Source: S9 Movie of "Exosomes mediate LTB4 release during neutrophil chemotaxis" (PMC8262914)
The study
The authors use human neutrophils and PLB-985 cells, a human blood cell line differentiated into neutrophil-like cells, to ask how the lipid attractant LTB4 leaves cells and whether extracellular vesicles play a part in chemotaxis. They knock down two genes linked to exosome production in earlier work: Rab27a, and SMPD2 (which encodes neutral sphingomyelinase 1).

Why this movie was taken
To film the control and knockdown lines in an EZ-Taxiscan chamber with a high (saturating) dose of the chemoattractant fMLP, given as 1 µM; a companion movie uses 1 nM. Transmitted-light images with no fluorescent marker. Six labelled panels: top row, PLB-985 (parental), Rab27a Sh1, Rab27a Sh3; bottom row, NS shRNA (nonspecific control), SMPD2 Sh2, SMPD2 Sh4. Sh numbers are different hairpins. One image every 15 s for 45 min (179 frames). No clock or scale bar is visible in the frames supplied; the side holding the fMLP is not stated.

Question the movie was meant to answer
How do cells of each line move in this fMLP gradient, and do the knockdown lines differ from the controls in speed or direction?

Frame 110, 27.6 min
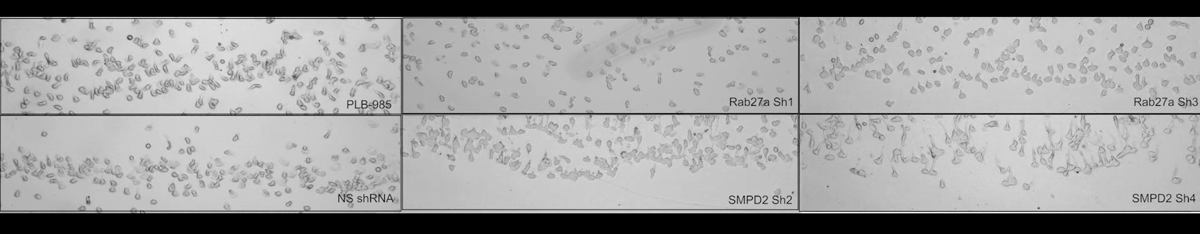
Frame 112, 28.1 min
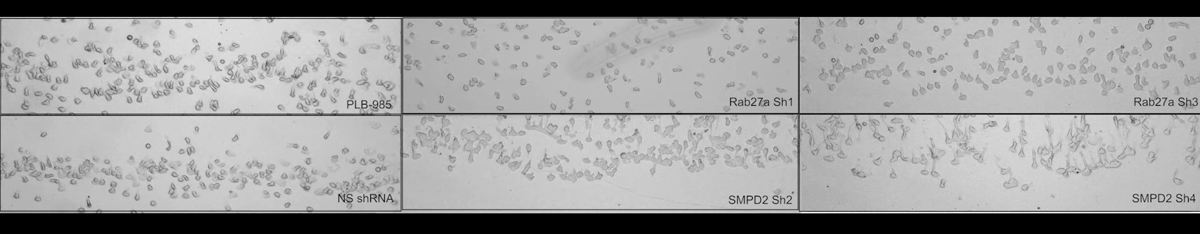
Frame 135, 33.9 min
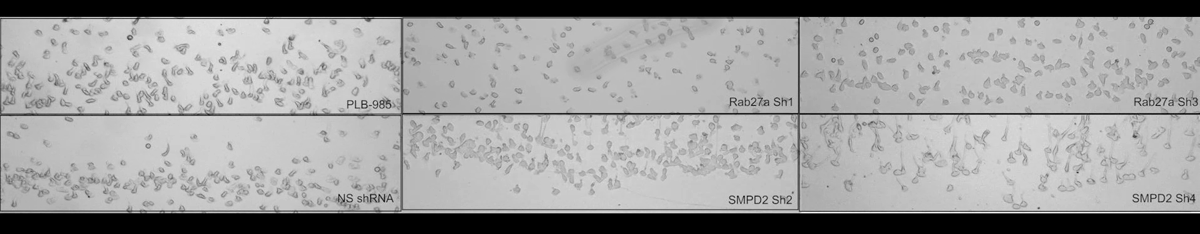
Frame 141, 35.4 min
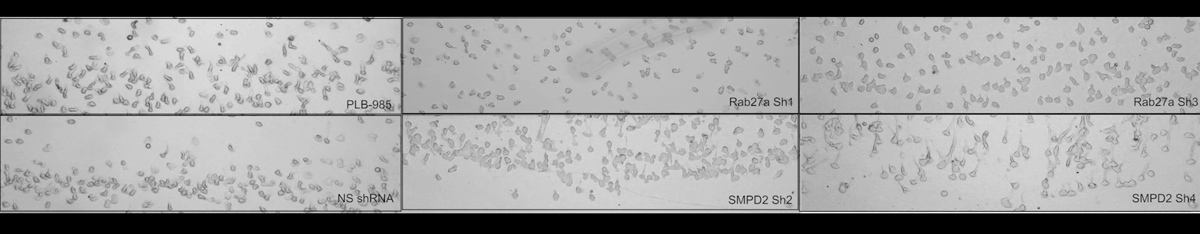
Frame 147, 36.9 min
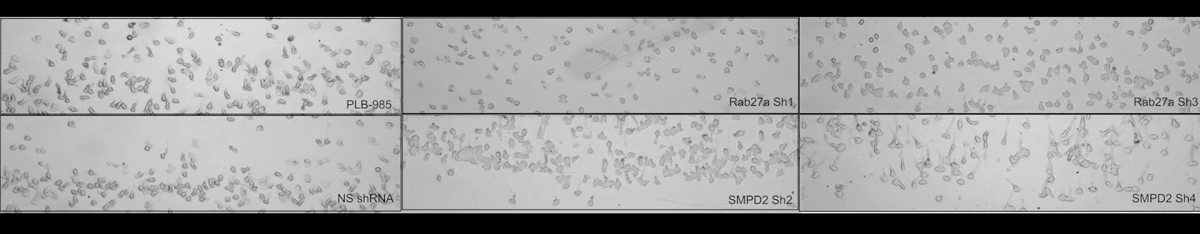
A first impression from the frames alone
Parental cells switch from compact to long-tailed crawlers about midway through the movie. Seen: up to about 20 min, most parental cells in the close-up are compact ovals with short rears. From about 25.5 min many trail parallel tails. By 33 to 45 min several are rods or long teardrops two to three times the usual length, and some keep that form for about 10 min while gaining little ground. One lies oblique to the migration axis from about 35 min and shortens again only near the end. The notes treat long tails mainly as an SMPD2 Sh4 trait, but unmodified cells acquire them in this same movie. Inference: impaired rear release may build up with exposure time, fMLP concentration, deposited adhesive material or crowding, and SMPD2 Sh4 may reach that state earlier rather than having a unique defect. Established: in neutrophils generally, tails form when rear contraction or adhesion release lags behind protrusion.

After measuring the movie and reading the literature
Some migrating neutrophil-like cells slowly grow longer
In one 45-minute migration film, the share of unmodified neutrophil-like cells more than twice as long as wide rose gradually from 1 of 26 to 9 of 31 measurable cells, with no sudden switch and no demonstrated cause.

A crawling neutrophil must release its rear as it advances; otherwise a tail is drawn out. The first reader saw unmodified PLB-985 cells change midway from compact to long-tailed. The counts support a smaller claim. Counting each measurable cell once per frame, those more than twice as long as wide go from 1 of 26 at 17 min to 9 of 31 at 43 min (p=0.016, uncorrected). Most remain below that cut-off. The rise is gradual, without a step at 25 min. Width stays constant and fixed debris does not progressively blur, so focus is not the reason. Neighbour distance does not predict elongation, so crowding is not supported.

What spoke against a wider claim should come early. The nonspecific-shRNA control does not gain long cells (1/20 to 2/33), although its median aspect ratio rises. Rab27a Sh1 does (1/70 to 10/68). In the other films the direction is often the same, but no matched unmodified-cell panel reaches significance by single-frame counts: primary neutrophils to fMLP 3/39 to 4/25, parental cells at 1 nM 0/11 to 9/43, vehicle-treated neutrophils to LTB4 6/35 to 18/70. Only a receptor-antagonist panel does (1/26 to 10/34). I therefore withdraw the firm statement that primary neutrophils do the same; elongated stragglers are visible there, no more.

Position gives a partial clue. Entry-zone cells stay compact, cells deep in the terrace early are compact, and late deep cells are long, which disfavours fMLP concentration alone. Individual parental tracks lengthen by 1.2% per min (CI 0.6-1.8, 53 tracks), but the aspect-ratio slope includes zero and Rab27a Sh1 tracks do not lengthen. Tracked speed falls during the run, yet late elongation does not correlate with slowness; in Rab27a Sh1 the sign is reversed. So ordinary rear lag in a minority, mixed with selection of cells that stay in view, is my preferred reading at about one in two. The film has no myosin or integrin readout and no late-added cells, so mechanism, cell age and surface change are untested.

SMPD2 Sh4 does have long cells early (3/12), but counts are small and it is compact at 1 nM, so the film neither proves nor excludes 'same state, earlier'.

The source figures of these assays, S5C, 3E-F, 4E and S3B, give tracks, speed and index only. Failed uropod retraction with long cells is known in this device (PMC9630475), where uninfected controls were reported not to elongate by a stricter test. The finding is modest and chiefly a caution to match run time.

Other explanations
1) Selection only (compact fast cells leave; long ones stay): about 0.25. For: fronts exit, within-track AR slope includes zero. Against: within-track length rises in PLB; long cells are not slower in the correlation. 
2) Surface conditioning by earlier cells: about 0.1. For: deep cells are compact early and long late. Against: the entry zone, crossed by most cells, stays compact. Not tested directly. 
3) Segmentation merges or sampling fluctuation in one panel: about 0.12. For: NS shows no AR>2 rise; panels in other movies not significant; NS and Rab27a Sh1 long objects are not aligned with migration (53-63 degrees). Against: parental strip bootstrap excludes zero, tails seen at close range, no neighbour-distance effect. 
4) Local fMLP concentration alone: about 0.02. Early deep cells have AR 1.30-1.35. 
5) Focus drift: about 0.01.

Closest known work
Nearest, opened in passages: PMC9630475. Human neutrophils in the EZ-TAXIScan toward fMLF; H. pylori infection gives elongated cells that fail to retract the uropod. Same: device, attractant, long-tailed shape. Differs: infection over 4-8 h. It states that prolonged incubation did NOT elongate uninfected controls (threshold 250% of control length, under agarose), which counts against a general time effect in primary neutrophils though the threshold is stricter. 
PMC3808352 (opened in passages): filamin-A-null mouse neutrophils polarise but cannot retract the uropod and elongate; Zigmond chamber, genetic. 
PMC10431918 (not opened; opening only): CD31 and uropod detachment. 
Left as new: only the within-run, gradual rise in an unmodified PLB-985 panel; no paper plotting this was found in my searches.

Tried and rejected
First segmentation timed out; second merged whole fields; one script gave no output. Sharp switch at 25.5 min: rejected. Focus drift: rejected. Depth alone: rejected. Crowding: not supported in PLB; in Rab27a Sh1 late cells, AR rises slightly with distance from neighbours, rho 0.12, opposite to crowding. Long cells slower: not supported. Alignment with migration: parental late only (median 30 degrees, 47 detections); mid-run parental long objects were at 61 degrees. Long tails as a consistent SMPD2 Sh4 trait: not seen at 1 nM. My earlier statement that primary neutrophils show the same rise is withdrawn as a firm claim: single-frame counts are not significant.

